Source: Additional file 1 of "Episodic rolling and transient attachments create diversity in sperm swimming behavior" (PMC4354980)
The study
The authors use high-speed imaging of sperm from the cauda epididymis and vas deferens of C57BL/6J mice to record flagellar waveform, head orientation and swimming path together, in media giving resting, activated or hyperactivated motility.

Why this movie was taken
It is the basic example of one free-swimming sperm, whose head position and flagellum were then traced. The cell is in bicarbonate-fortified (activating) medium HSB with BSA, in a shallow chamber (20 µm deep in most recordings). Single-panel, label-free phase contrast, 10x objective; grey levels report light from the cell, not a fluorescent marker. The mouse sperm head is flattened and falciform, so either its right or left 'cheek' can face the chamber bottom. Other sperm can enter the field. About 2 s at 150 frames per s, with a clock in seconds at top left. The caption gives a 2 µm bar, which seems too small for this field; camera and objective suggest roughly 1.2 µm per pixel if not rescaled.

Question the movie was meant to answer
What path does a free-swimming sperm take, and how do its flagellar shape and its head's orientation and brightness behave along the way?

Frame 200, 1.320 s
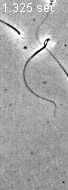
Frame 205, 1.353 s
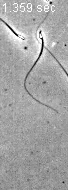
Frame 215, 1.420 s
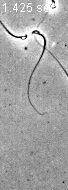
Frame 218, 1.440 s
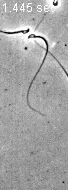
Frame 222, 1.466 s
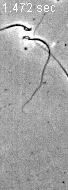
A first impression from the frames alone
The anti-hook bend dissolves in beats with a turnover but travels to the tip when the turnover fails. In a rolling beat (about 1.353 to 1.392 s) the anti-hook curve spreads through the midpiece, then flattens; the straight tail at 1.373 s carries only the older pro-hook bend. In the non-rolling beats, the reverse bend at about 1.69 s is found near the tip by 1.778 s, and the one at 1.904 s is well down the tail by 1.950 s. Bend fate and rolling may therefore be linked: the roll could consume or cut short the weaker half-beat, or a fully developed anti-hook bend could prevent the roll. A roll could also turn the curve out of view, so causation is inference.

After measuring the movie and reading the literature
Sperm roll hides the weaker tail bend
In one mouse sperm filmed from above, the weaker tail bend vanished from its own side mid-tail in 10 of 10 beats in which the cell turned over and travelled towards the tip in 2 of 2 beats in which it did not, but a flat image cannot tell whether that bend died out or merely turned out of view.

What could not be tested comes first: these are flat images, so they cannot show whether a bend decays or turns into depth, and only one rolling cell was traced.

A mouse sperm beats unevenly: a strong pro-hook bend is followed by a weaker anti-hook bend. This cell turns over once per beat until about 1.55 s, then keeps one cheek down (Fig 1G). The first reader thought the weaker bend dissolves when the cell turns over and reaches the tip when it does not.

I traced the tail in 303 frames and plotted curvature against distance and time. In the image the pattern is real. An anti-hook bend forms near the head in 12 of 12 beats, with overlapping size in rolling and non-rolling beats. Mid-tail, along its expected path, curvature lies on the pro-hook side in 10 of 10 rolling beats and on the anti-hook side in 2 of 2 non-rolling beats; the sign blurs at extreme path speeds, but the ranking holds. Near the tip only the non-rolling beats swing clearly to the anti-hook side. Bend counts agree: two per beat near the head but one mid-tail while rolling. In a tethered, non-rolling sperm of Additional file 2, 26 of 30 anti-hook bends were still counted at 52 px.

"Dissolves" goes further than the data. The paper says straight shapes occur at the turnover because the wave rotates into depth. In 7 of 10 rolling beats (one very weak) a late separate bend appears near the tip on the pro-hook side, where a turned-over anti-hook bend should arrive; in three it does not, and beat 4 has the opposite sign then. The pro-hook bend ahead does not clearly change side in any rolling beat, so the tail did not turn as one rigid flat body. A twist travelling in the straight stretch between the bends would explain both. That is inference, consistent with depth waves on both bends in mouse sperm and torsion in straight stretches in human sperm. True decay stays possible. That a full anti-hook bend blocks the roll is not supported.

Limits: the two non-rolling beats are the last two, and another sperm crosses this one then. Tracing near the crossing is unreliable, though the distal tail is clear, and contact may have stopped the rolling. The source paper shows the ingredients; I found no bend-by-bend comparison.

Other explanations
1. True decay or early end of the anti-hook bend in rolling beats (about 25%). For: near-zero mid-tail curvature on its path; 3/10 rolling beats lack the expected late distal bend. Against: the wave is turning at that moment, so the projection is uninformative; 7/10 beats show a late separate bend. Not excluded.
2. Rigid 180-degree turn of the whole planar wave (about 5%). It should also flip the distal pro-hook bend, which keeps its side in 10/10 rolling beats apart from small values near zero.
3. A fully developed anti-hook bend prevents the roll (about 5%). Its proximal size in the 2 non-rolling beats lies within the range of the 10 rolling beats; 2 beats cannot exclude a small effect.
4. Contact with the crossing sperm, or tracing errors at the crossing (about 5% as full cause). The crossing corrupts about 20-45 px in beats 10-11; the distal region is clear and the anti-hook bend is visible there in raw frames at about 1.73-1.75 and 1.95 s. Both non-rolling beats coincide with the crossing, so contact may be why the roll failed; untested.

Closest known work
Nearest: PMC4354980 (source, opened): same movie, straight tail at the roll explained by rotation into z; does not follow each bend.
PMC6023239 (opened in part): mouse sperm in 4D; z waves accompany principal and reverse bends, pass down the flagellum about once per beat, also in tethered cells; rolling occurs at z extremes with alternating direction. It makes an out-of-plane reading likely; in the parts read it does not compare the fate of the reverse bend with and without a roll.
PMC8249298 (passages): torsion in human sperm peaks in low-curvature stretches between nearly planar bends.
PMC11809349 (passages): simulations; beat symmetry cannot be read from lab-frame tracking of a rotating sperm.
PMC13288012 (passages): 3D tracking method for mouse sperm flagella, called quasi-planar.
PMC8387022: search abstract only.
Left as new: the beat-by-beat comparison in one cell (10 rolling, 2 non-rolling), and that the leading pro-hook bend does not change side when the head does.

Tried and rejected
Fully automatic tracing failed from about frame 153 (stationary tail, intruder), so waypoints were added. Distal peak counts at 75-82 px in the main movie were noisy from tip errors and not used. Rigid whole-tail flip: contradicted by the pro-hook bend. Traced length as a test of depth bending: inconclusive. Anti-hook size as a predictor of rolling: no separation. The one roll in Additional file 2: too coarsely sampled. Search for older rodent torsion work: irrelevant hits.

